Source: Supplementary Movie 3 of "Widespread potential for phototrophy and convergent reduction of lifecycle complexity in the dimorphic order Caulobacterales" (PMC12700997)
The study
The authors compare genomes of hundreds of Caulobacterales species to trace how their lifecycles, shapes and metabolism evolved. They also film a few cultured bacteria to follow how individual cells grow and divide.

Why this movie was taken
It is one of three time-lapses, each of a different species (Phenylobacterium immobile, Escherichia coli and Caulobacter crescentus), used to track cells through two successive rounds of division. This one shows C. crescentus strain CB15 on a 1% agarose pad of PYE growth medium at 30 °C. It is phase contrast with a 100× objective; there is no fluorescent marker, and cells appear dark on grey. Panel a (upper left) shows one cell; panel b (right) shows six additional cells. The black area at lower left is empty. Frames are 30 s apart, with a printed clock running from 00:00:00 to 03:19:30 (400 frames; playback 30 frames/s, 15 min of real time per second). Scale bars 1 µm. The images were aligned after recording.

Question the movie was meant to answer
After a cell divides, when does each of its two daughter cells divide in turn, and how do the two times compare?

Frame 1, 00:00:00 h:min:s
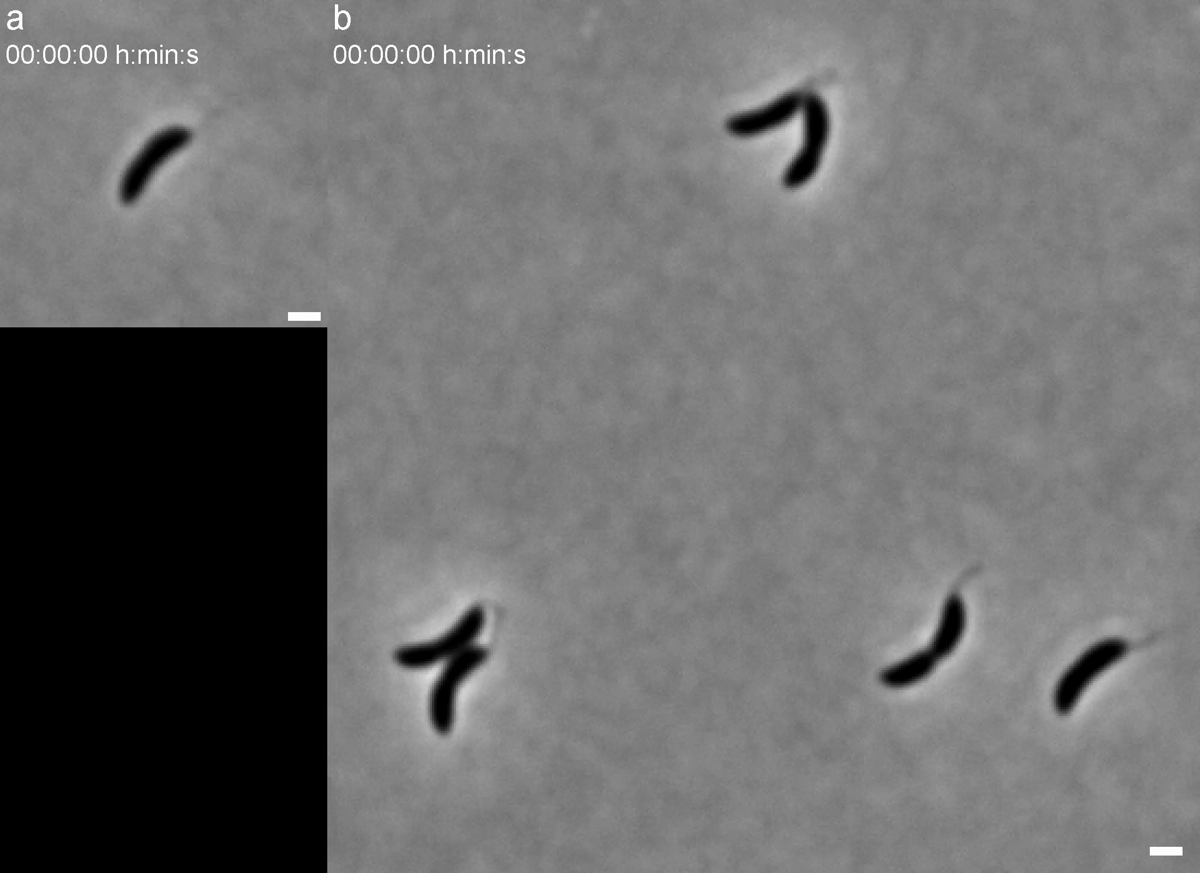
Each Caulobacter crescentus cell here is a polarised machine that divides into two unequal daughters. Other work shows that the stalked daughter keeps the old pole, with its thin envelope extension and adhesive holdfast, and can restart DNA replication almost at once. The swarmer daughter inherits the flagellated pole, and the regulator CtrA blocks its replication origin until it differentiates into a stalked cell. That extra step should make the swarmer divide later than its sister, and following both daughters through their next divisions tests this directly.

The cells are already at different cycle stages, so the population is not synchronised. Their curved bodies fit the crescent shape imposed by the crescentin filament. Thin stalks extend from one pole of the lone cell at the right of panel b and of its neighbour, and more faintly from the cell in panel a, marking these as stalked cells. The neighbour is late predivisional: a deep waist separates its stalked half from the stalk-free half, the future swarmer, so division is probably close. The other four cells lie in two pairs, with stalk-like threads near their adjacent poles. The upper pair meets at those poles, perhaps through shared holdfast, although a recent division could also leave cells side by side. None of the other cells shows so deep a constriction.

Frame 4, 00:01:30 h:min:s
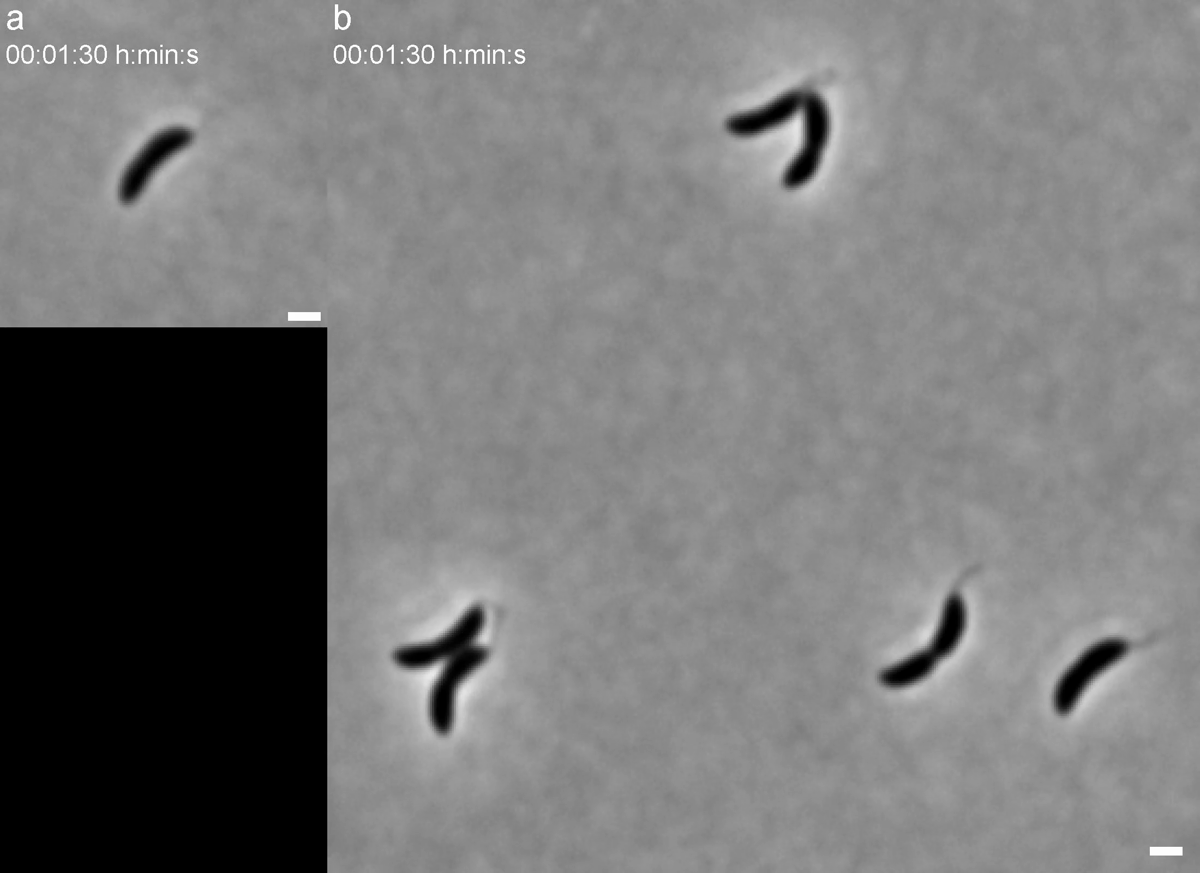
None of the seven cells visibly divides or changes shape in these 90 s, which fits how slowly the *Caulobacter* cycle runs. If these cells double their mass in roughly 1.5 to 2 h, as is usual for this species in rich medium at 30 °C, each should lengthen by only about 1%, a few hundredths of a micrometre and too little to see here.

The late predivisional cell still holds its two halves in line across the deep waist. The FtsZ-directed division machinery is probably still remodelling wall and membrane there, but phase contrast cannot show whether the two cytoplasms are already sealed from each other, so its daughters' clocks cannot yet be started. The stalk of the panel a cell is now hard to make out. A slight focus change is likelier than loss of the stalk, which is continuous with the cell envelope, but that cell's stalked identity stays provisional.

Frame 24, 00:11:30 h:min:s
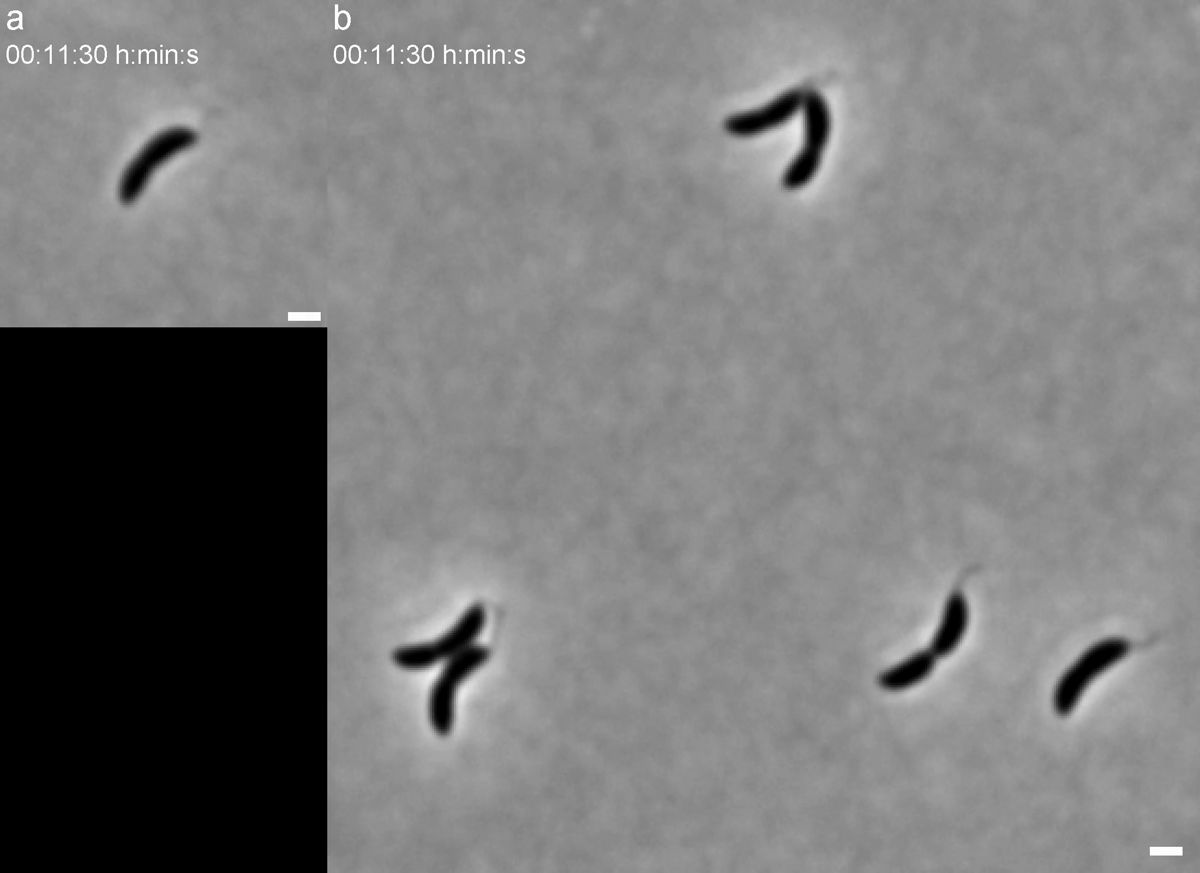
The late predivisional *Caulobacter* cell is finishing cytokinesis. Its waist narrows gradually over these 10 min until only a thin, paler neck joins the stalked and stalk-free halves. FtsZ-guided wall synthesis and remodelling probably draw in the inner membrane and wall, while Tol-Pal helps the outer membrane follow. The halves keep their alignment, so final separation is not established.

In other work on this species, the inner membrane fuses about 18 min before the outer membrane (PMC11474046). Sealing separates the kinase DivJ at the stalked pole from the phosphatase PleC at the opposite pole, so CtrA is inactivated and degraded on the stalked side but stays active in the future swarmer. Their fates may therefore already differ here, although phase contrast cannot show it.

The panel a cell lengthens by about 0.1 µm, or 3%, and the lone stalked cell by even less. Both fall short of the 6–8% that the assumed doubling time predicts, so the cells may still be adapting to the pad. None starts a clear new constriction.

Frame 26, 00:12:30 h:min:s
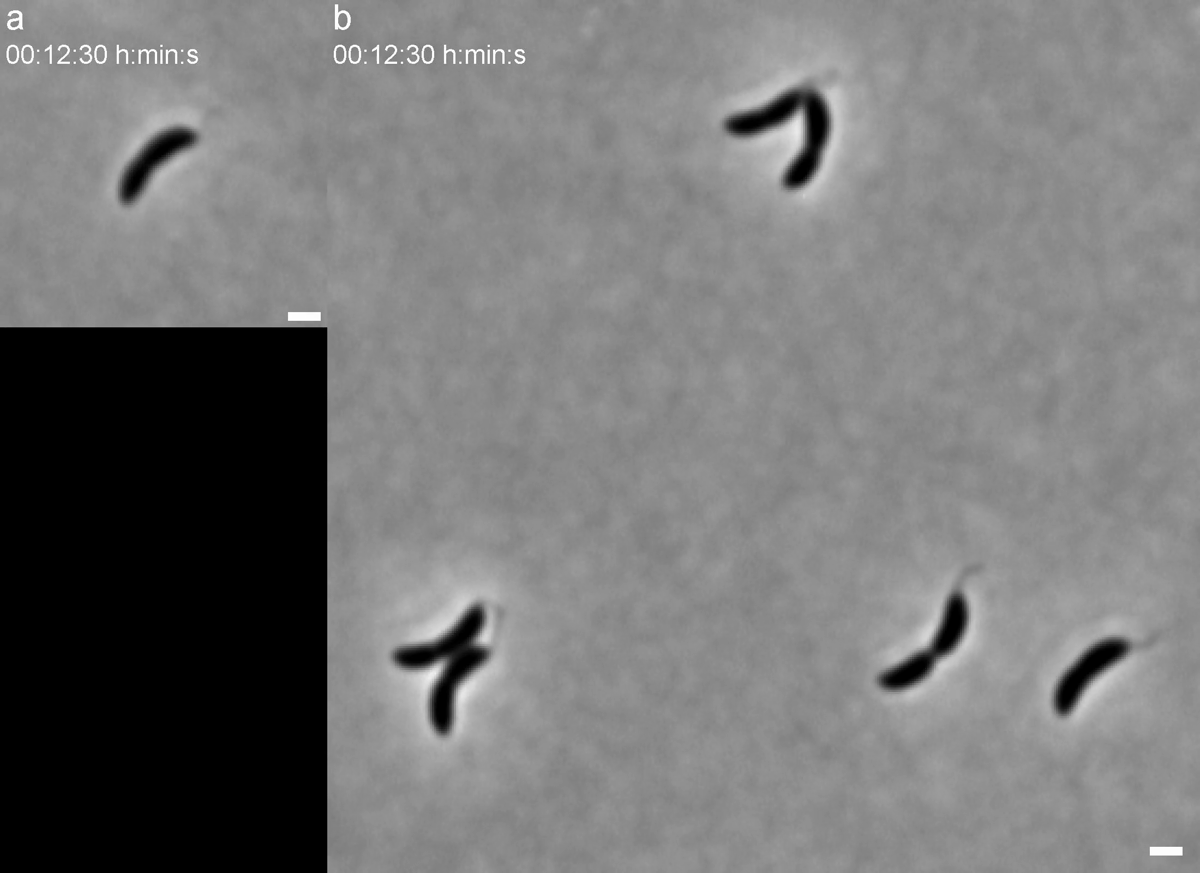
The late predivisional *Caulobacter* cell is still held together by its thin neck. Its stalked and stalk-free halves have neither separated nor swung out of line over this minute, so there is still no division from which to time the daughters. The last link is probably a small bridge of wall and outer membrane that hydrolases and Tol-Pal must resolve. Two daughters lying end to end on the agarose after separating would look much the same, however. A sudden change in the angle between the halves would be clearer evidence of release than the paleness of the neck.

The other cells show no measurable growth, as expected when a minute adds under 1% to their length. The stalk-bearing lone cell beside the predivisional one has no deep waist. One cell of the upper pair may be slightly narrowed toward its free end, but this is too faint to call the start of constriction.

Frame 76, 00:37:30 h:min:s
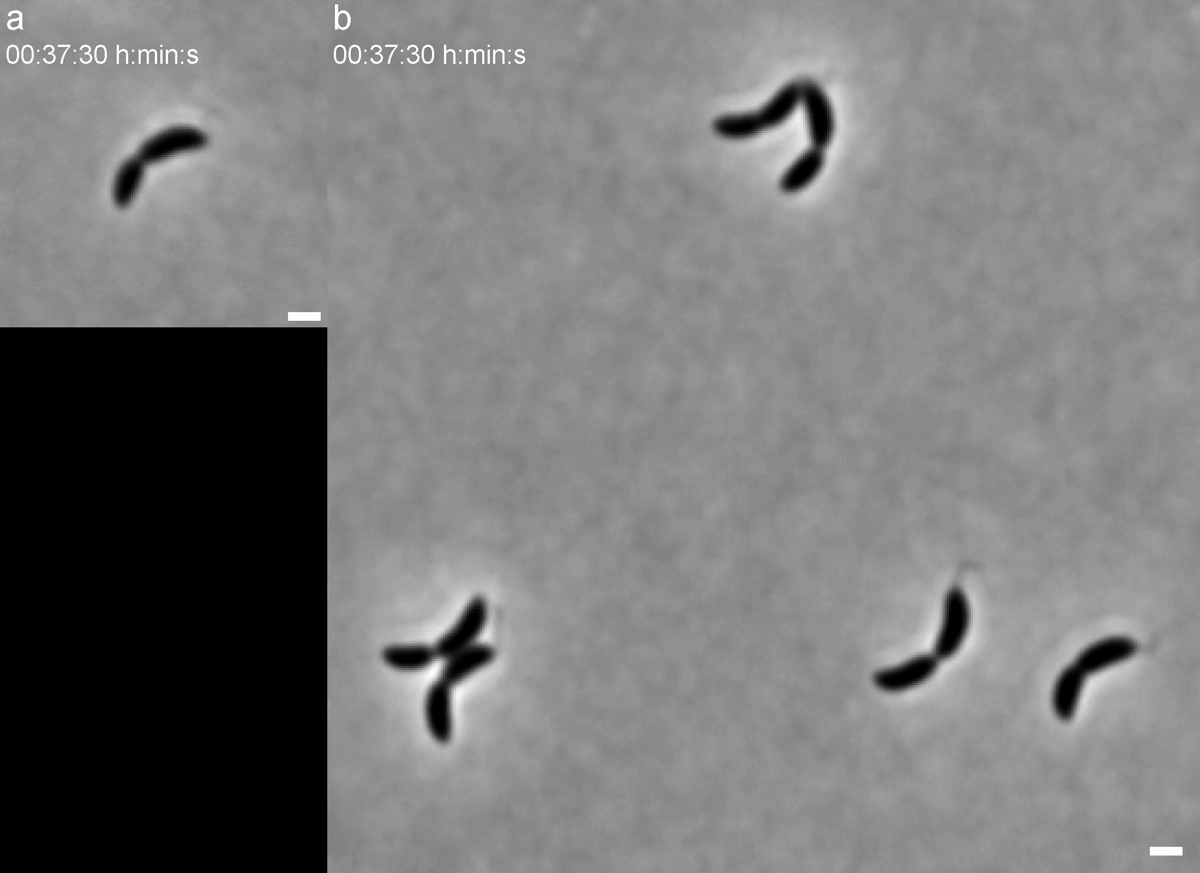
Five of the six *Caulobacter* cells that lacked a deep waist now move into division. The cell suspected of narrowing in the upper pair and one cell of the lower pair constrict first, clearly by about 24–28 min. The panel a cell, the other lower-pair cell and the stalk-bearing lone cell follow, with waists deepening mainly after 29 min. Other work attributes the site to a MipZ gradient, highest at both poles, that confines FtsZ near midcell (PMC3355305). The waist lies off-centre in most of these cells: in panel a the half on the side of the provisional stalk pole is about 1.5 times larger than the other, and in the lone cell about 1.15 times. The future swarmers therefore start smaller and may need more growth as well as differentiation.

The cells are more closely staged than the first note implied. The two lower-pair cells reach the same depth of constriction within about 8 min of each other, which makes newly separated sisters less likely.

The original predivisional cell's neck pales almost to background by about 26 min and its halves each lengthen slightly, but they remain end to end. They have probably parted or nearly so; release is still unproven, and growth may already be proceeding in sealed compartments.

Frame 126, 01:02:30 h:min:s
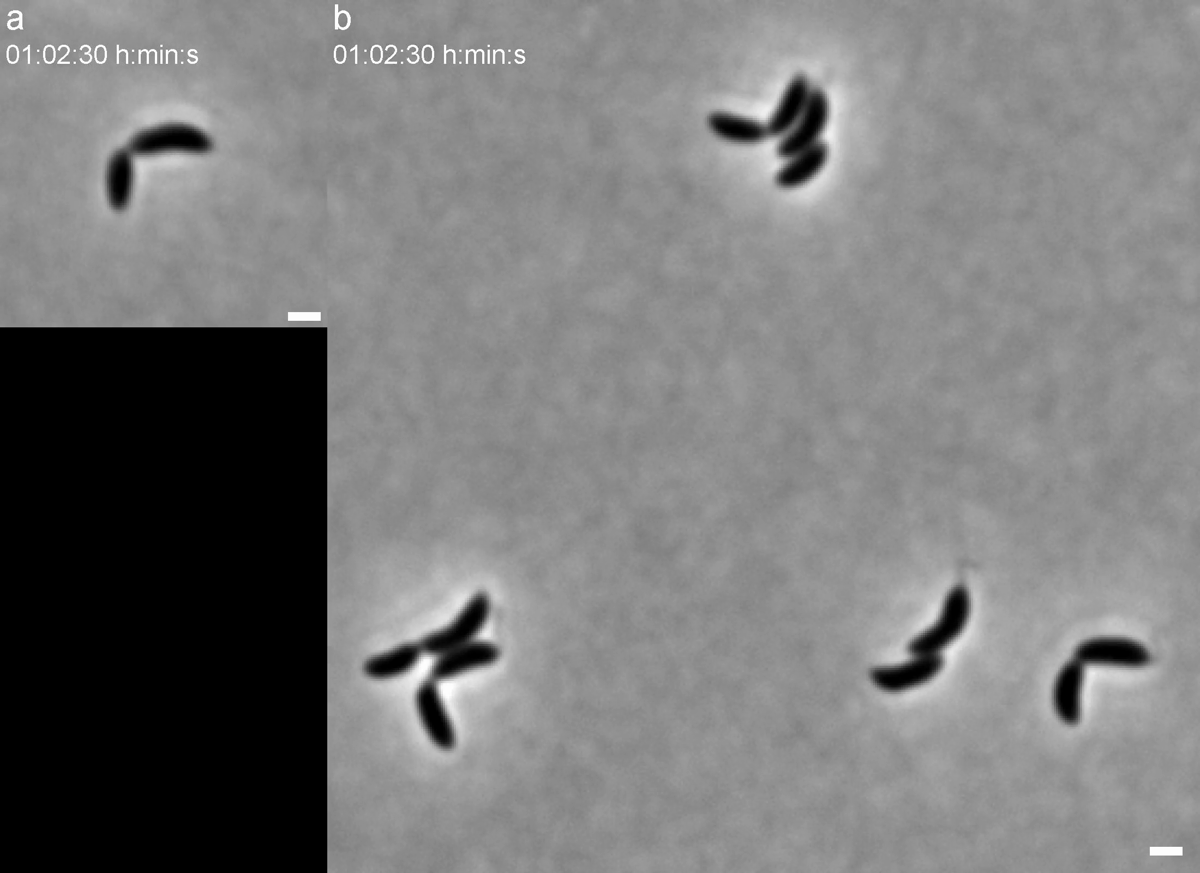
The *Caulobacter* cells now complete division, giving most daughter pairs a usable starting time. In the upper pair, the first cell to constrict comes apart abruptly: its halves hold steady at a thin waist until 45.5 min, then within one 30 s frame the stalked half springs sideways and lies partly beside its sister. So sudden a release suggests that a last envelope link held elastic strain and then gave way, though this is a guess. Its neighbour, the last of the seven to form a deep waist, bends progressively there after 58 min. The panel a cell, the lone cell and the lower pair hinge or part at their waists mostly at about 38–48 min. Hinging alone could still leave a last envelope bridge.

The original predivisional cell's halves also slip past each other, mainly after 41 min, so they are now separate. They may have parted earlier, with growth only now pushing the touching poles aside.

The future swarmers stay beside their sisters; other work also finds that 1% agarose keeps swarmers from moving away (PMC11474046). Both daughters enlarge. Where they can be measured, the stalked ones gain slightly more in the original and lone pairs, whereas both panel a daughters gain about 10% in 12 min. Growth therefore continues in swarmers even though, in other work, CtrA blocks their DNA replication. No daughter shows a deep new waist yet.

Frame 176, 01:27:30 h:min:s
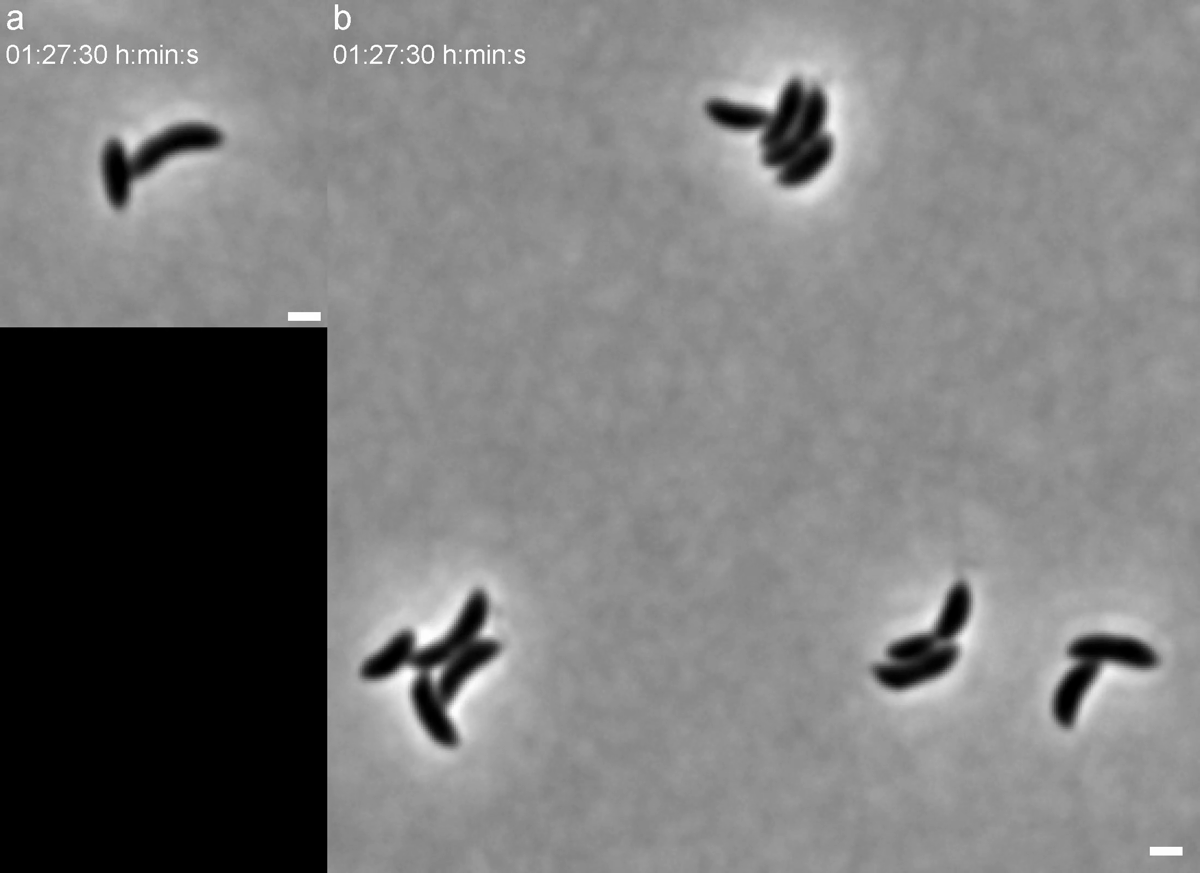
The stalked daughter of the original predivisional cell now reaches its own division ahead of its swarmer sister, the order the asymmetric cycle predicts. Its waist deepens from about 71 min, and by 87 min the stalk-bearing half and the new swarmer half sit at a sharp angle, though a last envelope bridge could remain. The sister grows from about 2.2 to 2.7 µm without a clear deep waist. It has probably differentiated and begun replication by now, but its later start and smaller birth size could both hold it back. Because this pair's separation time is uncertain, the order is firmer than the interval.

In the upper group, the long cell that narrows from about 84 min is the stalked-pole daughter of the first cell to divide there; its shorter, free-pole sister only grows. The other daughters mainly elongate. Both panel a daughters enlarge by roughly a quarter in 25 min, consistent with a mass-doubling time near 1.5 h or less. The lone cell's swarmer lags, however, gaining about 9% in area against 15% in its stalked sister between 60 and 78 min. Other work reports that swarmers grow about 13% more slowly on average, with the slowdown tied to G1 (PMC11474046). The head start may therefore come from birth size and cell-cycle entry, with a growth difference added in some pairs.

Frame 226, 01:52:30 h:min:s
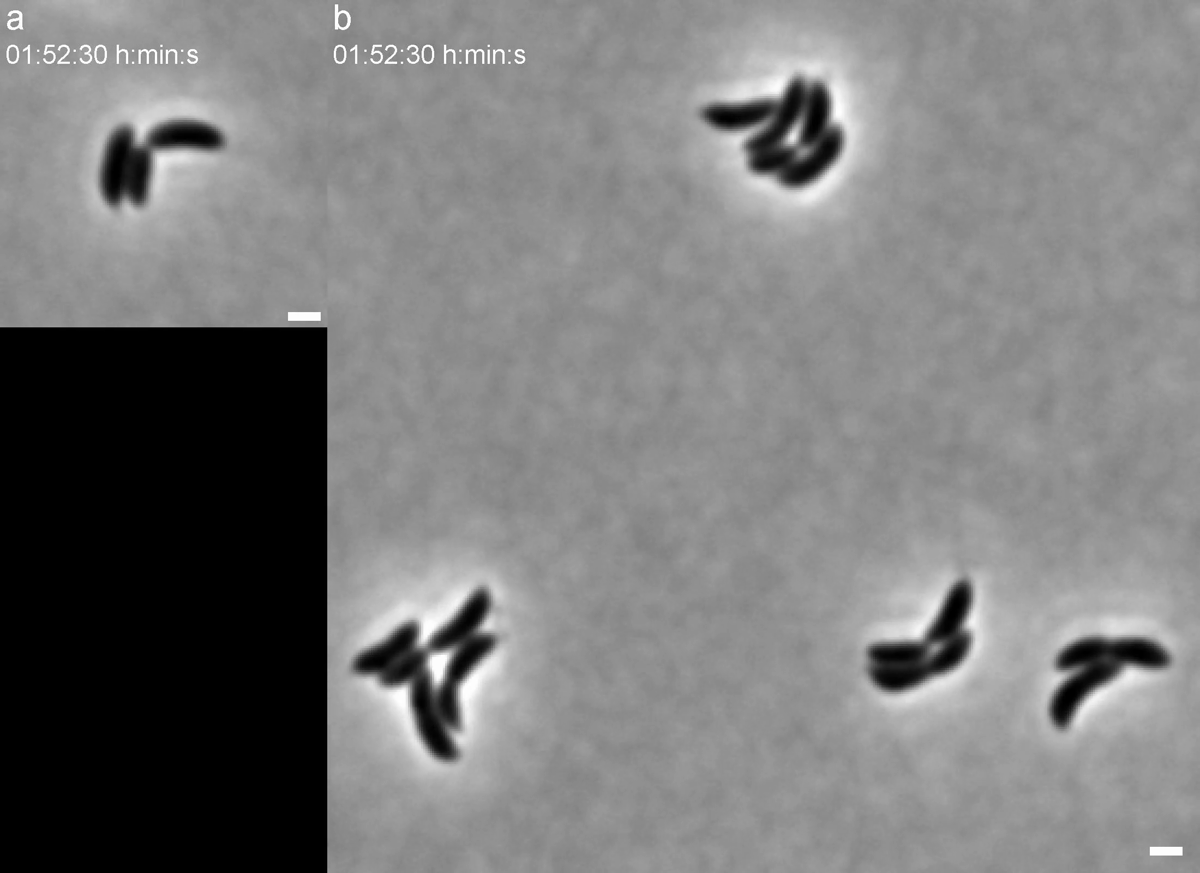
The stalked-pole daughters now divide first in several *Caulobacter* families, strengthening the link between stalked fate and an early cycle. In panel a, the larger daughter bends at its waist from about 96 min and its halves lie apart by 104 min, while its smaller sister only elongates. In the lower pair's group, the two daughters that kept the stalked poles narrow and hinge, from about 95 and 108 min, before either free-pole sister forms a deep waist. In the upper group, the stalked-pole daughter of the first cell to divide also parts, with a clear pale gap between its halves by about 108 min; its sister is still undivided. The lone cell's longer daughter now has a deep waist, and its sister does not.

The original pair gives the first measure of delay: its swarmer daughter constricts clearly from about 96 min and begins to bend by about 112 min, when its neck is about as thin as its stalked sister's was at 84 min. The lag at the same stage is therefore nearly 30 min. Their uncertain birth time cancels in this difference. The lag probably combines differentiation, during which other work shows CtrA holding replication back, with growth from a smaller birth size.

